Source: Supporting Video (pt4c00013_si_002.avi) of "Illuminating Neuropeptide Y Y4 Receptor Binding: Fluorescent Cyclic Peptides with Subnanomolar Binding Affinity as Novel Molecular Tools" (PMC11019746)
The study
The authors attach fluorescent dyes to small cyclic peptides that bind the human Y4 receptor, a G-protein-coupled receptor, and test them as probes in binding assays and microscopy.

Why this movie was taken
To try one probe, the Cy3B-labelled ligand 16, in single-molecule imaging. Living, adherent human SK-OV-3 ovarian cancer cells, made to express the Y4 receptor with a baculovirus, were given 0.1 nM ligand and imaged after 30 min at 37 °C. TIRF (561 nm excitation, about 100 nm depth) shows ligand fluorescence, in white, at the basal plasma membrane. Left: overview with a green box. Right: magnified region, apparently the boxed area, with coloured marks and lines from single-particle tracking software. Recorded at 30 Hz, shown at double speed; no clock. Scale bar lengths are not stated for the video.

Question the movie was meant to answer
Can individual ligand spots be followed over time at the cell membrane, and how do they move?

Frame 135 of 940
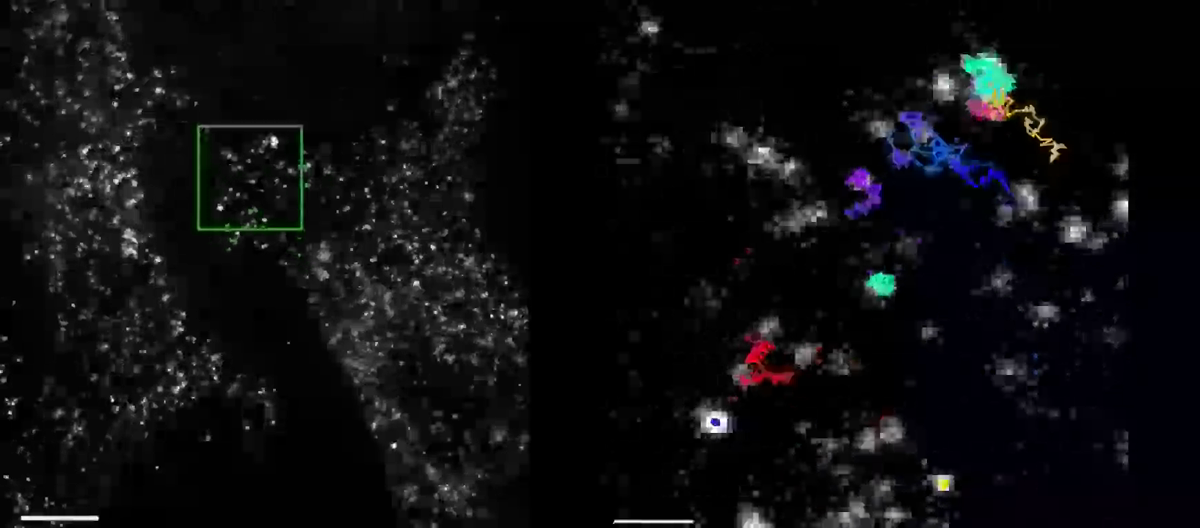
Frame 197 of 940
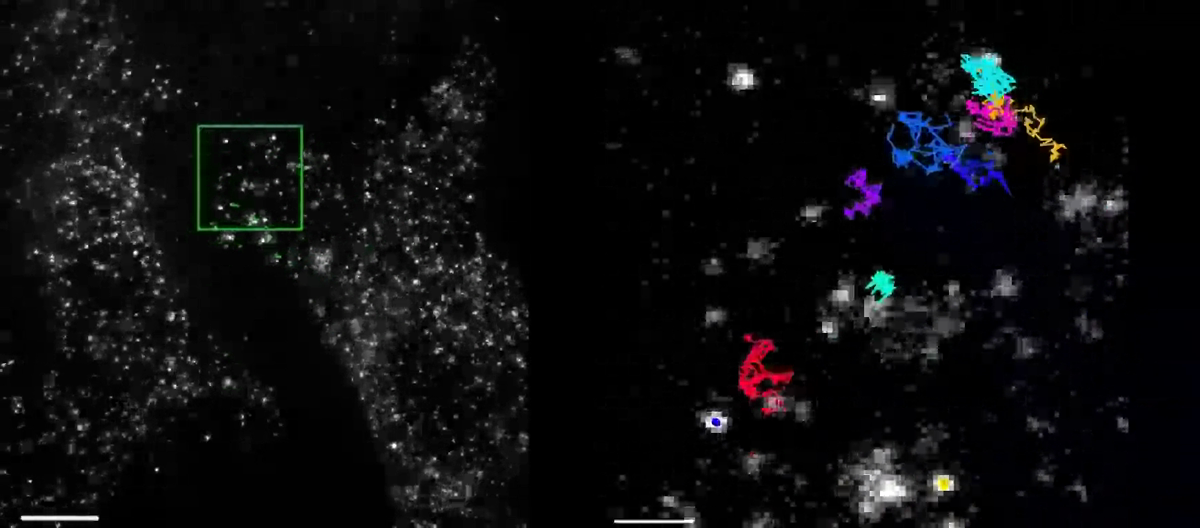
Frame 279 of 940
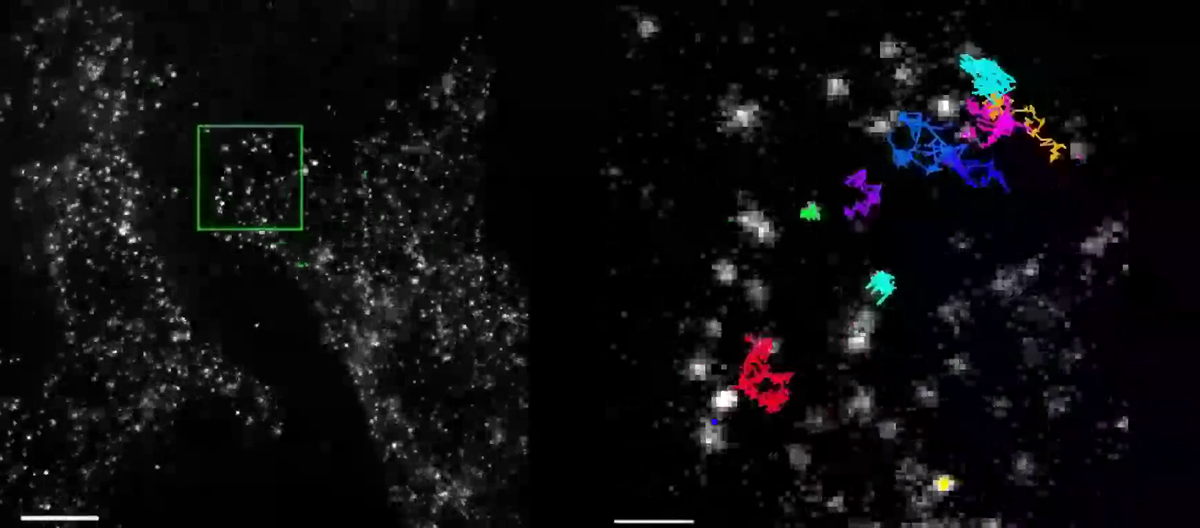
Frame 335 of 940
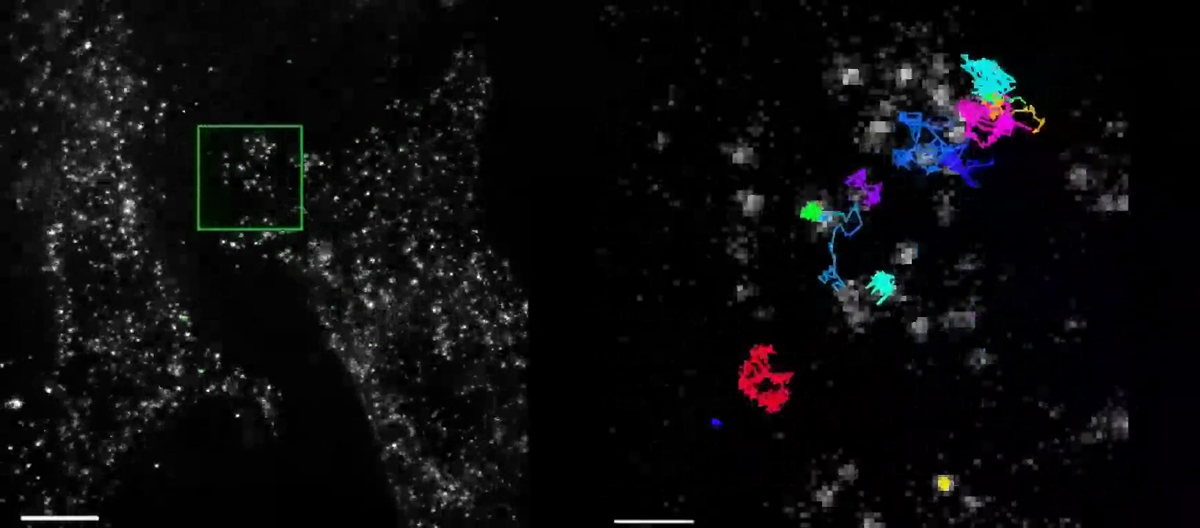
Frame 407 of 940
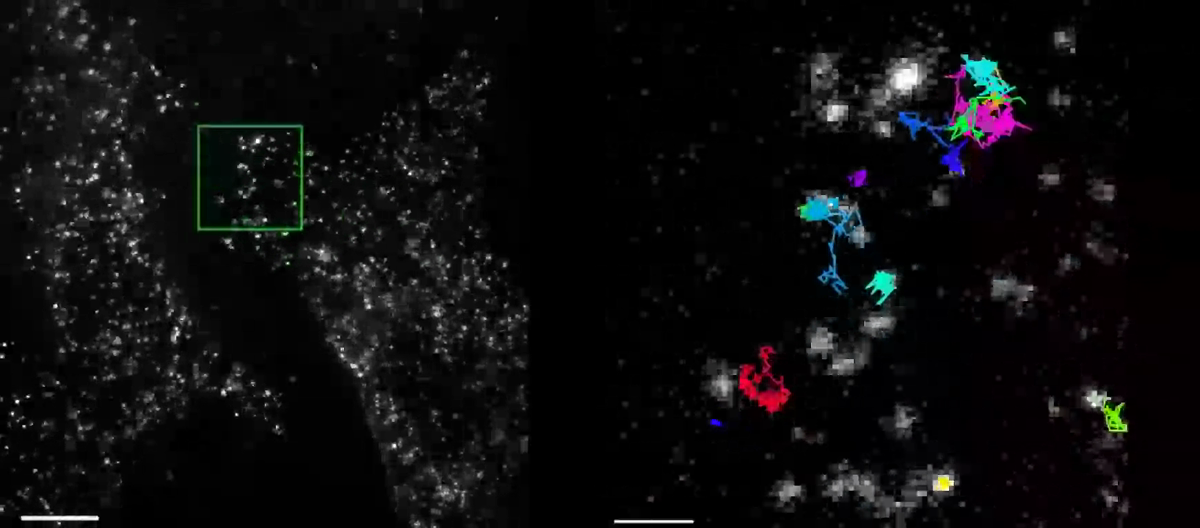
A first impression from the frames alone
A second site is re-occupied, including by spots that were not tracked. One complex hovers here around frames 108-188 and another from about 483 to 569. Fluorescence without an obvious new track also lies on or touching the patch at 349, 641, 775 and 885-939, while the site is dark or faint at other times. Repeated occupancy for most of the movie suggests a stable trap, one dye with long dark states, or repeated ligand binding to one held receptor. The track lists would miss the later visits.

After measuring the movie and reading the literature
Confined ligand spot vanishes and returns in place
In one tiny patch of cell membrane a labelled ligand spot disappears and comes back three times, each time with no other spot close enough to have walked in, which fits a flickering dye on a confined molecule but does not exclude new molecules being trapped.

What could not be tested comes first: there is no second movie, second colour, concentration series or structural marker, so the cause of the returns is inferred.

The patch itself is real. In the unmarked overview panel, which carries the same pixels, a spot sits there in 42% of frames, against a median of 2% around it. Outside the active periods of the two displayed tracks it is still 29%, more than any of 800 random positions. It is lit with interruptions from frame 1 to about 449, then 475-689, briefly 737-767, and 873-939. The first reader's list needs correcting: trails stay on screen for roughly 300 frames, the orange track covers frame 641, and the light at 775 is mainly a neighbour. Six of seven listed sites in the box also have two or more episodes.

Here the spot roams a patch of about 0.2 um radius, inferred from the optics, before and after darkness; sites A, D, E and off-cell spots are essentially fixed.

Why does it return? For three of three clear returns the nearest spot one frame pair earlier was 8 to 11 px away, more than the usual step. Two of three losses are equally clean; one is ambiguous. Isolated off-cell spots do the same: none of 17 returns at five spots had a neighbour, and 15 came back within 0.85 px after gaps of 10-94 frames. A sixth spot never returned, and the two longest gaps ended displaced, so long dark states are not shown. Rebinding to one receptor is unlikely by the paper's rates, below 1% per gap, though these come from CHO cells at 22 C.

Against a single blinking dye, brightness and centre change between episodes. Across persistent sites, clean losses have fewer neighbours than ordinary spots do (6/41 vs 32/70, p = 0.0009), but the difference is not significant once background is matched (1/13 vs 10/25, p = 0.06; 1/11 vs 2/10, p = 0.59), and arrivals are mixed (p = 0.03 and 0.45). I therefore put blinking at about 50% and capture at about 33%.

Missing tracks are probably a display rule: only tracks over 150 frames were shown, by my reading, and the last visit has 67 frames left.

The paper names confinement and leaves deeper analysis aside. The nearest work, on beta2-adrenergic receptors, already shows receptor trapping. Conclusion: observation confirmed, interpretation partly supported, a modest new case of a known kind.

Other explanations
1. Patch that captures successive complexes: about 33% as the main cause. For: confinement is real, brightness and centre change between episodes, other spots cross the site. Against: 0 of 3 clear returns had a spot within 7 px one kept frame before. A fast arrival inside 67 ms remains possible.
2. Repeated ligand binding to one held receptor: about 4%. In-place onset fits. With the paper's k_on (0.24, fast phase 1.3 per nM per min) and 0.1 nM ligand, the chance of binding within a 100-frame gap is 0.13-0.7%, and dissociation in 31 s about 0.6%. Rates are for CHO cells at 22 C; the movie is SK-OV-3, imaged after incubation at 37 C, so this is an argument from rates, not a test.
3. Movement into and out of the TIRF field (vesicle, coated structure): about 8%. In-place changes fit; no marker or axial data, so untested.
4. Chance crossing of a crowded region: about 3%; 0 of 800 random positions match.
5. Movie artefact: about 2%; but persistent trails explain why the patch looks marked for so long.

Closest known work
Nearest: PMC8394669 (opened): beta2-adrenergic receptors imaged by TIRF are trapped in defined domains, more often after agonist. Same: confinement of a G-protein-coupled receptor. Differs: analysed within single trajectories, with domains 'not visited by multiple trajectories'. Left as new: only that one patch in a Y4-ligand movie is lit repeatedly, cause open.
PMC11090110 (opened): M1 receptor has a confined/immobile state on a 100-250 nm scale; its tracking closes gaps up to 100 ms due to 'the fluorophore's transient dark states'. Gaps here are about 0.8-3 s.
PMC9810740 (opened): GABA-B receptors trapped on actin/filamin, with a marker.
PMC4648588 (opened): EGFR immobile in clathrin-coated pits.
PMC2952625 (opened): TRPM8 vesicles in corrals of 0.4-0.8 um radius for 2-8 s; rarely more than one spot stops at the same location.
PMC11019746 (source, opened): names confinement only.
PMC7060173, PMC7536177 (abstracts only): blinking can mimic clustering. Sungkaworn 2017 (receptor hot spots) was seen cited, not opened.

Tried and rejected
A loose onset/offset test (661 onsets) was dropped because missed detections and wobble inflate it. A strict version with ordinary positions as positive control compared long visits at persistent sites with short ones elsewhere; on recheck, matching visit length and background weakened it, so it is now secondary. The earlier claim of off-cell dark gaps up to 642 frames was withdrawn, because the two longest returns are displaced by 1.5 and 2.2 px; the supported range is 10-94. Off-cell spot (107,329) was left out as a control: 5 of its 8 returns had neighbours. The count of 131 of 137 recurrent sites was demoted. Right-panel intensity was rejected because trails cover the site. Centroids were replaced by Gaussian fits. No repeated kept frames in the right panel. Limits: display clipped to black, compression, half the frames decoded.

